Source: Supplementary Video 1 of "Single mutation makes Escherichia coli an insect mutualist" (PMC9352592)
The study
The authors work with the brown-winged green stinkbug Plautia stali, a plant-sucking insect that normally carries a gut bacterium, Pantoea sp. A, in a specialised region of the midgut. They rear the insects with this bacterium, with none, or with laboratory Escherichia coli, and compare the insects and the bacteria over host generations.

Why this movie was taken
It is part of the basic description of the normal insect and its usual bacterium, before the E. coli experiments. It shows a group of newborn nymphs on and around the pale eggshells of their egg clutch, on a light background. It is a single colour view in ordinary light; no fluorescent marker is mentioned and the bacteria are not labelled. The individual clutch's treatment is not stated, but the paper cites the movie when describing insects with their normal bacterium. No clock or scale bar is visible in the two frames seen; frame interval, playback speed and magnification are not given.

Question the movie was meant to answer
What do newborn nymphs do after hatching, and how do their bodies and mouthparts relate to the eggshells?

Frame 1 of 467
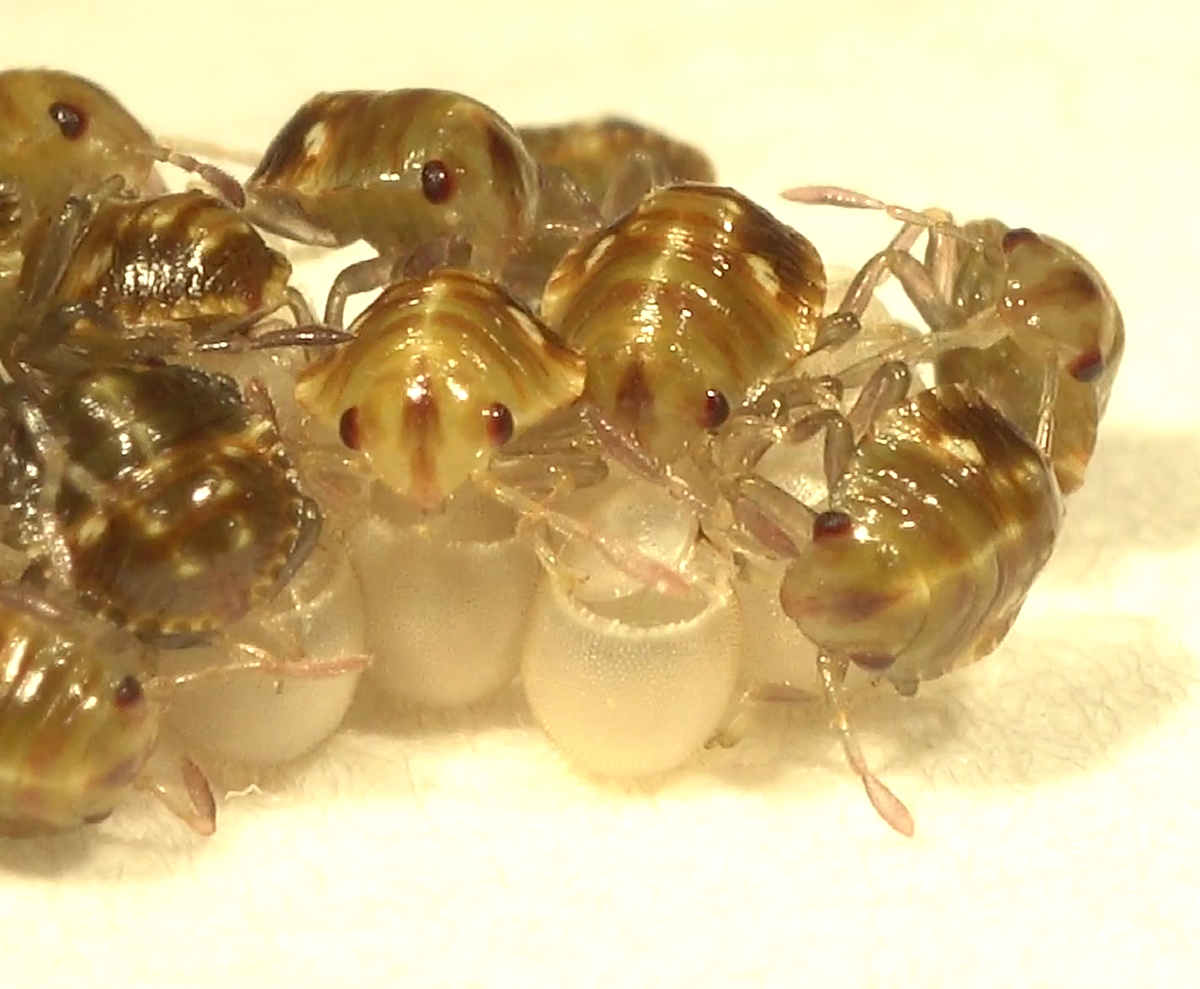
These are first-instar *Plautia stali* nymphs, still clustered on the clutch they came from, at the stage when a stinkbug normally acquires its gut bacterium. In this species the mother smears *Pantoea*-containing excrement onto the eggs, and newborns are reported to suck it from the surface for about half an hour after hatching (PMC6544922). The gut they bring is still a simple tube: bacteria settle in the posterior midgut, and crypts form around them over the first and second instars (PMC6544922). The movie asks whether behaviour brings mouthparts (a jointed labium sheathing fine stylets) and contaminated shell together; the bacteria themselves cannot be seen.

Hatching is over for the visible animals. The front eggshell is empty and translucent, its lid opened along a rim fringed with tiny processes, which in stinkbug eggs serve gas exchange and sperm entry. The nymphs have stayed rather than dispersed, gripping shells and neighbours. Some are pale olive-yellow and others dark brown, probably because their new cuticles are at different stages of tanning, which would fit slightly staggered hatching. The outermost nymph already points a straight, pale rod from the front of its head into the clutch, probably its labium. The central nymph holds its head tip just above the rim of another shell, a posture suited to probing, but its labium cannot be resolved yet. Antennae extend among siblings and shells, possibly sampling chemical and touch cues that hold the group together.

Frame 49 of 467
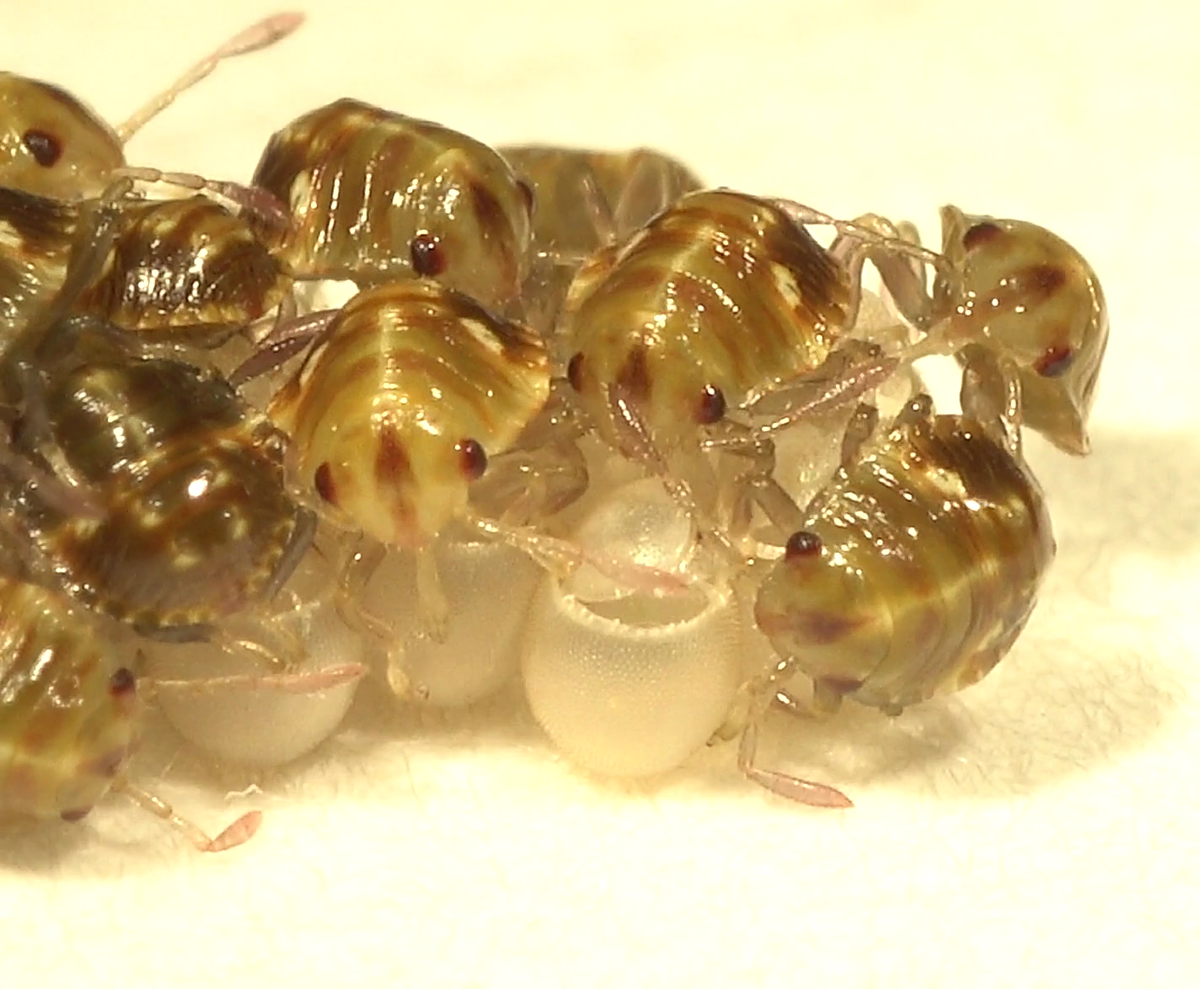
The nymphs are working over the clutch rather than leaving it, and one of them plainly brings its mouthparts to an eggshell. As the central nymph lifts its head, a pale midline rod appears below the head tip and dips behind the fringed rim of the opened shell beneath it. Late in the interval the nymph lifts this rod out over the rim and sets its end on the outer wall of the same shell, then shifts its body and brings its head down. A foreleg, with its own knee and clawed foot, reaches over the wall beside it and both antennae are elsewhere, so the rod is its labium. Moving from inside the rim to the outer wall within a few frames suggests sampling of the shell surface, not one fixed insertion.

The outermost nymph keeps its straight, pale rod running from the front of its head toward the shells throughout, while its two antennae swing separately, so this too is most likely a labium. Such a steady hold fits sustained probing; in stinkbugs the labium braces the stylets while pumps in the head deliver saliva and draw fluid back. Neither stylets nor swallowing is visible, and the end of this rod is hidden among legs and shells. The neighbours keep sweeping their antennae, probably sampling shells and siblings, while their feet hold on.

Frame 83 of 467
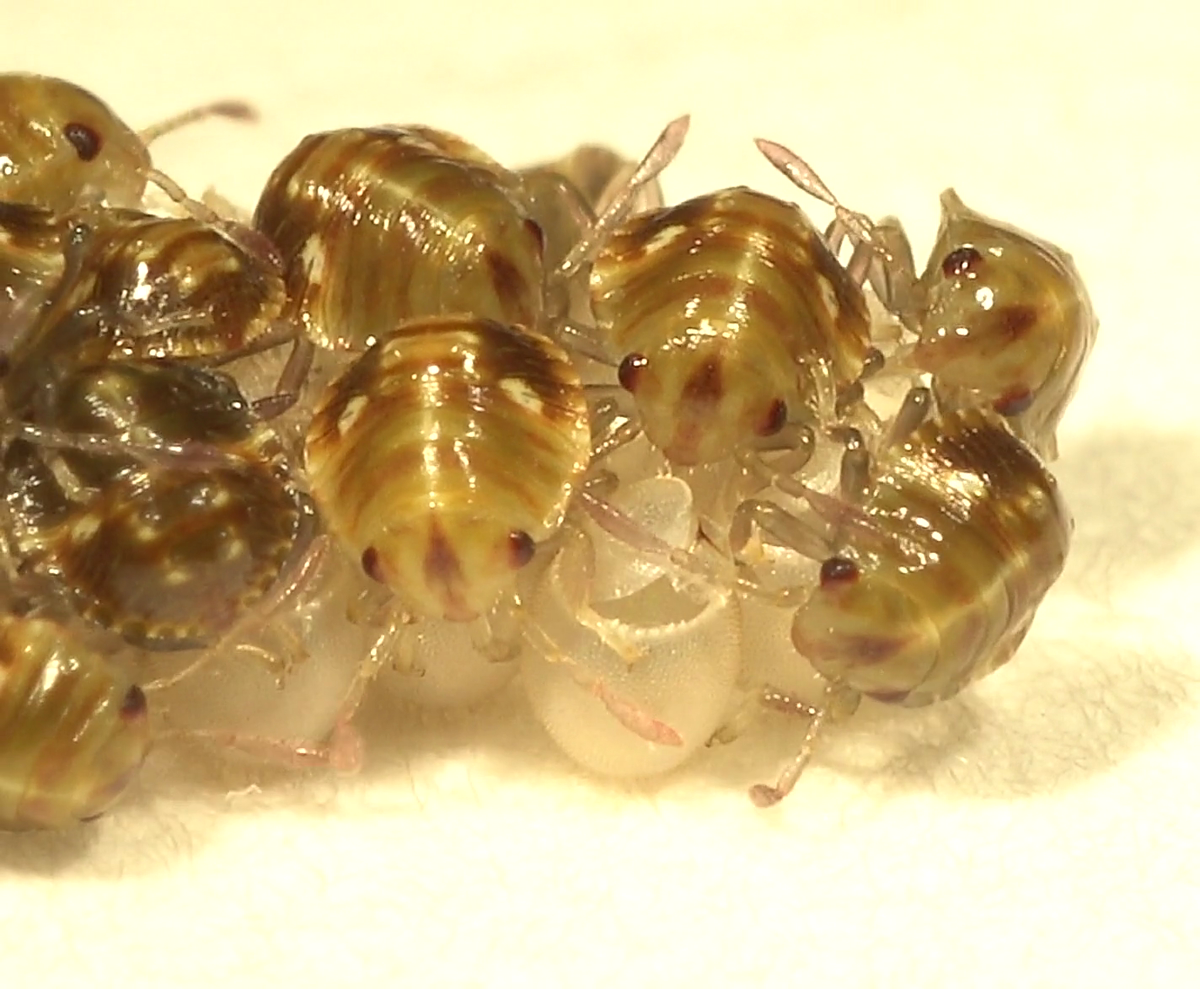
The nymphs are moving further into the clutch, and the central one goes on working its labium over the shell wall. Its pale, jointed labium stays clear for most of the interval, with the end moving sideways along the outer wall toward the gap beside the neighbouring shell. It then foreshortens as the nymph walks forward in steps until its head overhangs the wall, though a stub still shows below the head between forefoot and antenna. In another stinkbug species, the labial tip taps or slides over a surface before the stylets go in (PMC7469201), so this looks like searching or surface uptake.

The sibling behind it pivots and lowers its head until the eye that faced us is hidden, which could bring its mouthparts down too. The outermost nymph rocks toward and away from the shells, so the rod at the front of its head shortens, reappears, and is now mostly hidden; repeated probing and simple foreshortening are both possible.

The lower outer nymph backs away, then partly returns. As it does so, a pale rod with a dark end shows between its head and the gap beside the opened shell, apart from the antenna and so probably a third labium. It is repositioning within the group, not dispersing. Stylet entry and ingestion remain unproven.

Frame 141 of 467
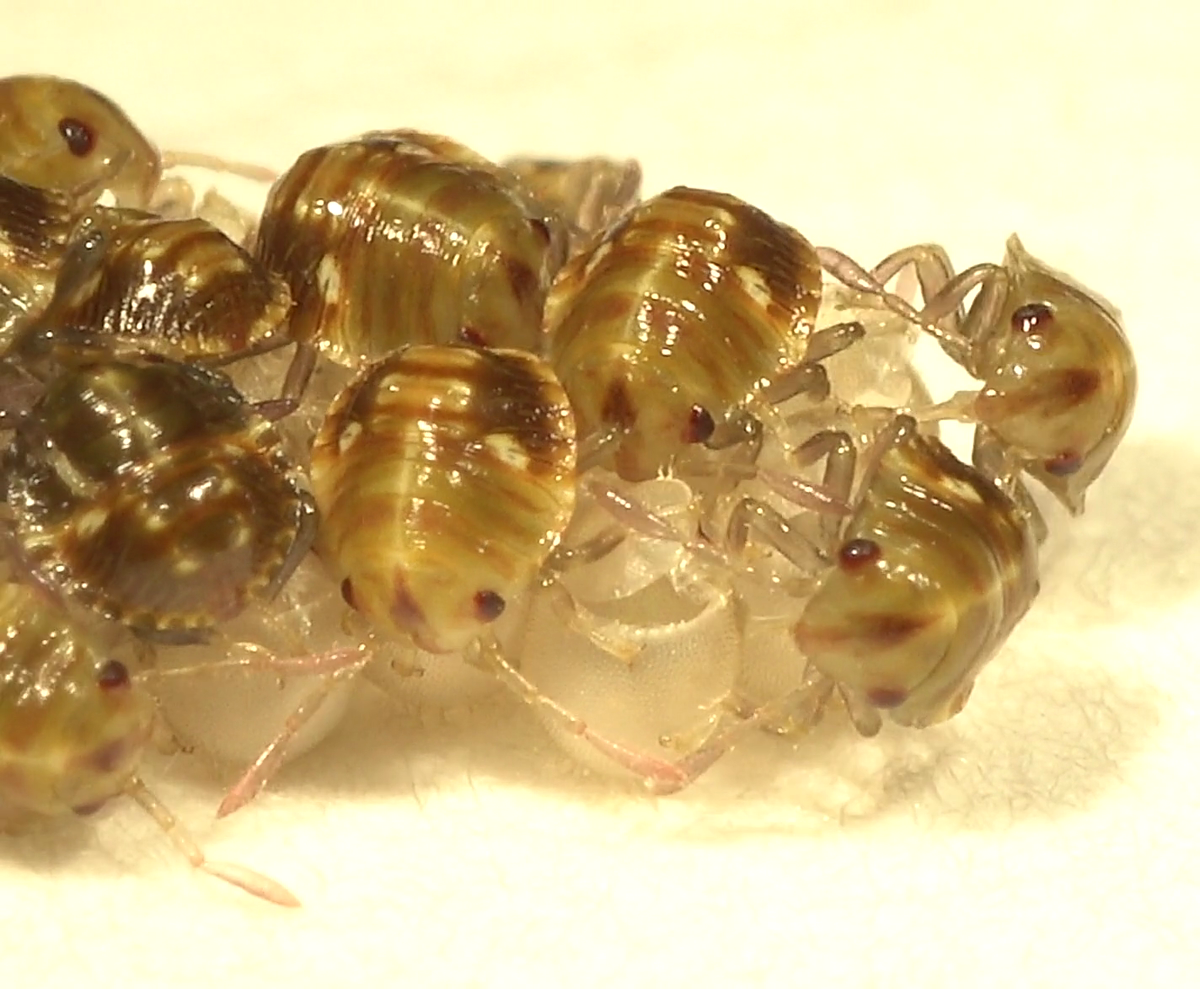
Three nymphs now hold their mouthparts against or into the clutch. The outermost nymph's pale midline rod emerges from hiding and stays in view as the head draws back, while an antenna swings separately and the legs remain bent beside it. The rod's earlier disappearance therefore need not mean it stopped probing; the head and siblings could have hidden it. Its far end is still obscured, so I cannot tell shell from crevice.

The lower outer nymph probes the flank of the opened front shell. A pale rod runs straight from the front of its head to a darker end segment lying against the shell wall, and this arrangement lasts through the second half of the interval although its antennae sweep. Such persistence fits feeding on surface material or probing, but no stylet is visible. The central nymph's labium is mostly hidden below its head; partway through, its dark end reaches out briefly toward the gap between shells and is drawn back.

The nymph above the opened shell turns and tips its head toward it, and the one behind the central nymph lifts its head, then lowers it again. The central and lower outer nymphs spread their antennae over the front shell, where the tips meet more than once, probably testing shell and sibling by touch and smell. No visible nymph leaves, so the group remains near its likely symbiont source.

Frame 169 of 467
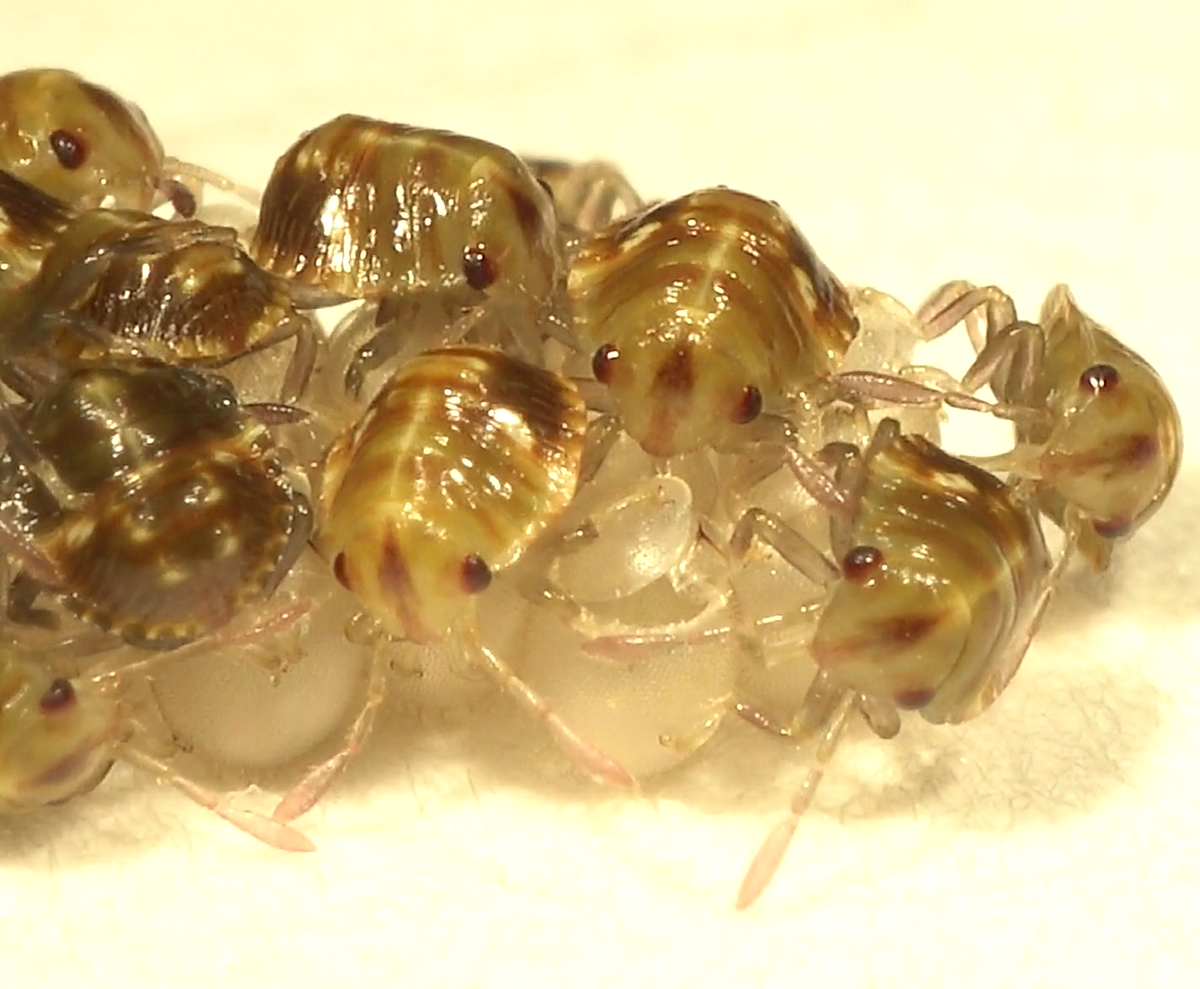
The outermost nymph still appears to be probing, and the case that its pale midline rod is the labium is stronger. The rod keeps pointing into the clutch as the antenna on one side swings up and away from the siblings, then back among them, and as the head edges outward. An independently sweeping antenna beside a held rod suggests local sensing during probing. Its tip is still hidden, so neither the target nor uptake of bacteria is established.

The lower outer nymph also keeps its labium across the flank of the front shell, its dark end segment against the wall, while it swings an antenna from shell to substrate. The central nymph's body barely moves, yet its mouthparts do: the dark labial end reaches out beside the base of one antenna toward the gap between shells, then is lost again. Feeding-related searching therefore continues in animals that look still.

The nymph above the opened shell pivots late until both eyes face us, its head now over the detached lid. The pale limb lying across that lid ends in claws, so it is a leg, and no labium of this nymph stands clear. Behind the central nymph, a sibling raises its body on its legs, perhaps making room to reposition its mouthparts. Exploration thus extends beyond the shells, but no visible nymph leaves.

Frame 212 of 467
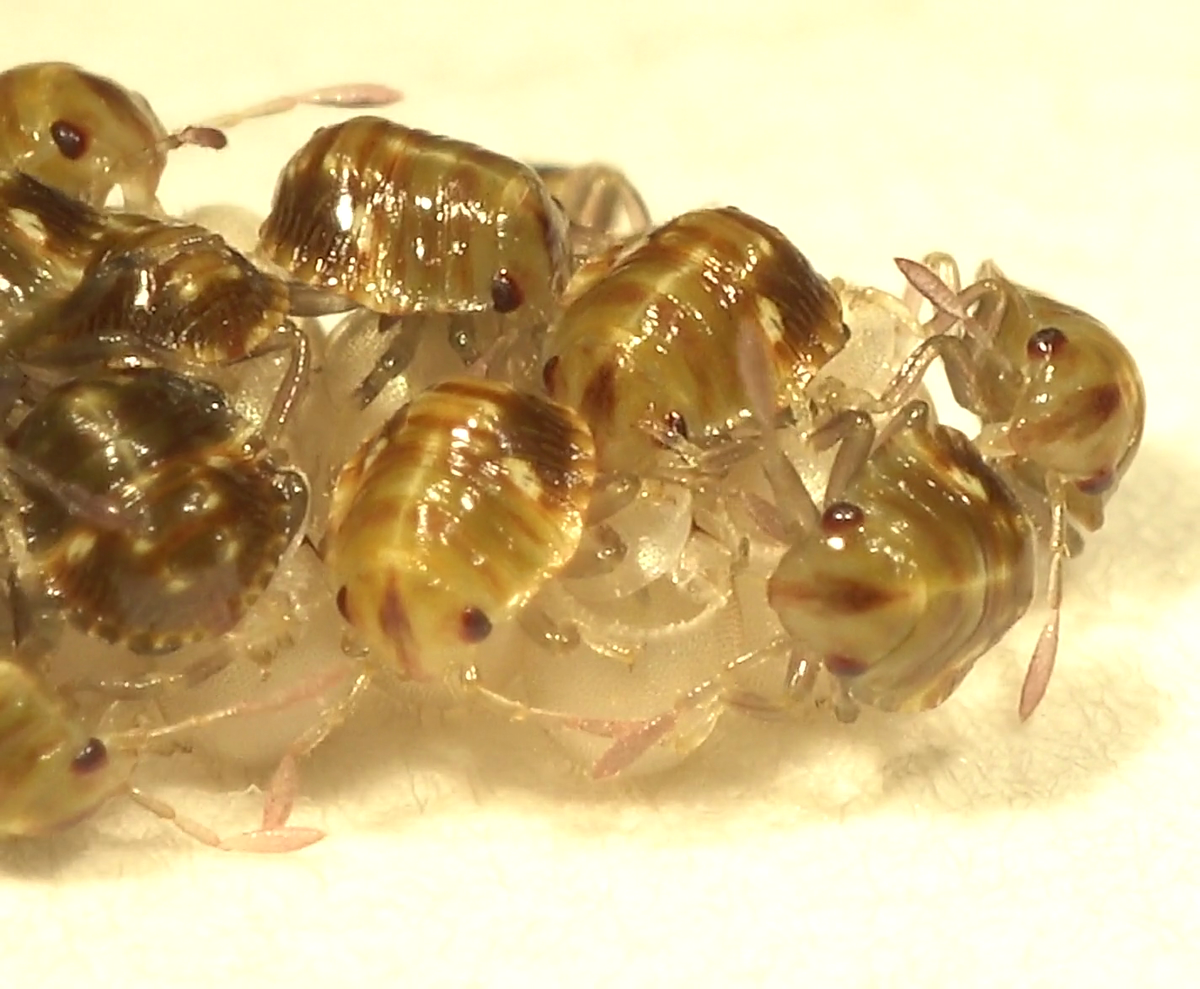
The nymphs are packing more tightly around the shells while several keep exploring them with their mouthparts. The lower outer nymph moves inward, draws its antenna off the substrate, and shifts its labial end from the flank of the front shell up toward that shell's lip, so its excursion was local searching, not departure. The central nymph largely holds its place, but its labium reaches out beneath its head with the dark end down near the gap between shells, and later out sideways over the front shell. These changes of site fit repeated testing of the shell surface.

The lower outer nymph's antennae now reach across the front shell and up over the nymph above the opened shell. That nymph turns toward the central one and lowers its head beside the lid, where probing is possible but no labium stands clear. Touch and smell probably help hold such an aggregation around its likely symbiont source.

The outermost nymph also edges inward, with one antenna raised and the other swinging down outside the group. The base of its labium still points inward, but the rest is hidden behind its sibling, so contact can't be judged. At the rear, another nymph bends an antenna down onto its siblings, then lifts it away. Bacterial uptake remains unseen.

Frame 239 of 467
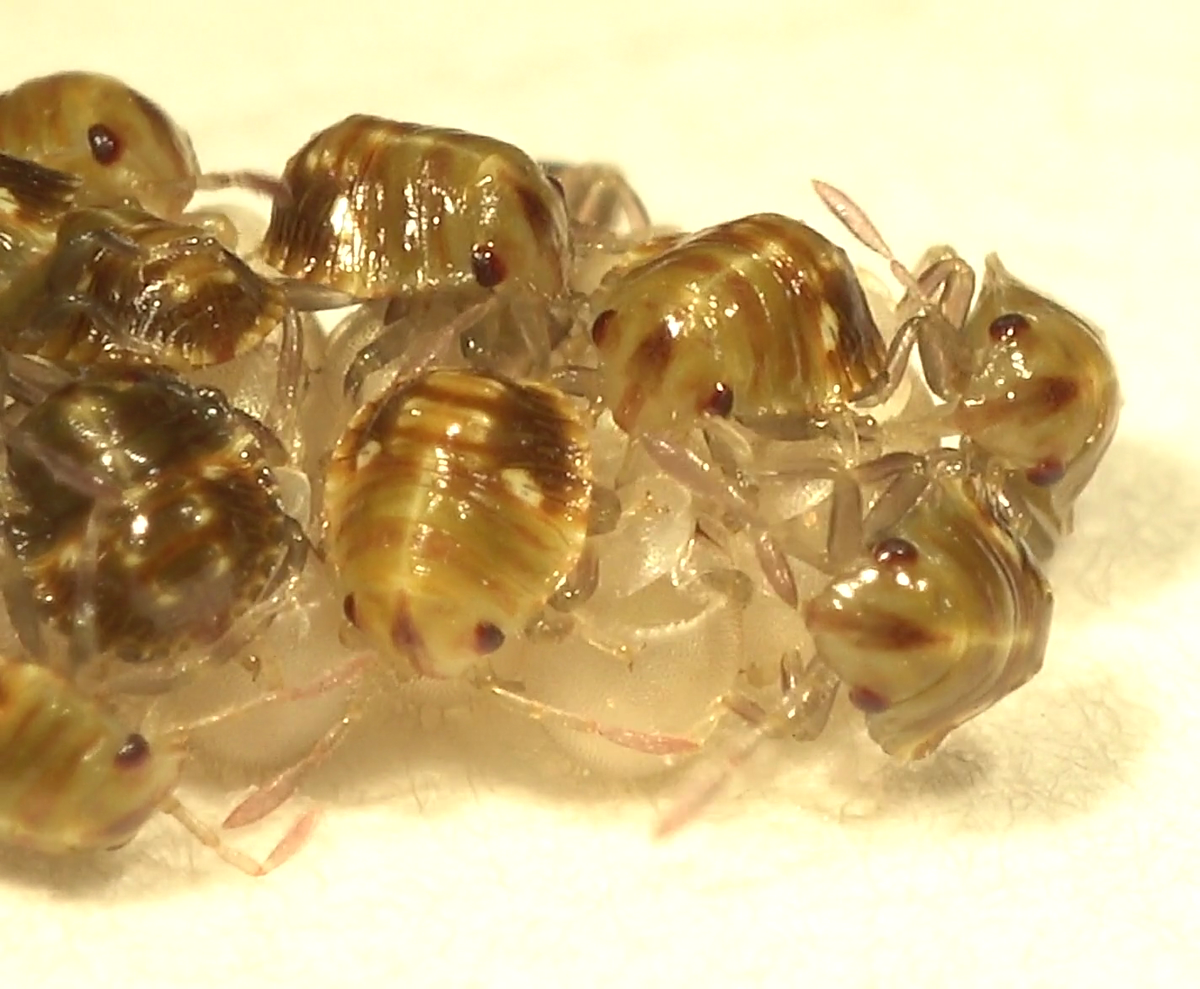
The outermost nymph has kept its presumed labium directed into the clutch, so its concealment in my last note was probably siblings in the way rather than an end to probing. As the lower outer nymph backs off late in the interval, the pale midline rod is exposed between the outermost nymph's eyes, reaching toward the shells. One antenna lifts while the other swings inward, so sensing continues around a held mouthpart. The tip remains buried among legs and shell edges.

The retreating lower outer nymph does not let go of the clutch: its labium stretches back to the front shell, where the dark end bends over the lip into the opening. The central nymph stays in place, puts its dark labial end out over the shell once, and moves an antenna to the substrate and then back over the front shell. Behind it, a pale rod comes into view at the end below the sibling's head, probably another labium. Mouthpart contact with shell edges is thus spread across the group, though uptake of *Pantoea* is unproven.

The tighter packing was temporary. The nymph above the opened shell shifts outward and drapes an antenna across it toward the lower outer nymph, which withdraws over the same period; touch could have prompted this, but contact is unresolved. Spacing is being renegotiated, with no visible nymph leaving the clutch.

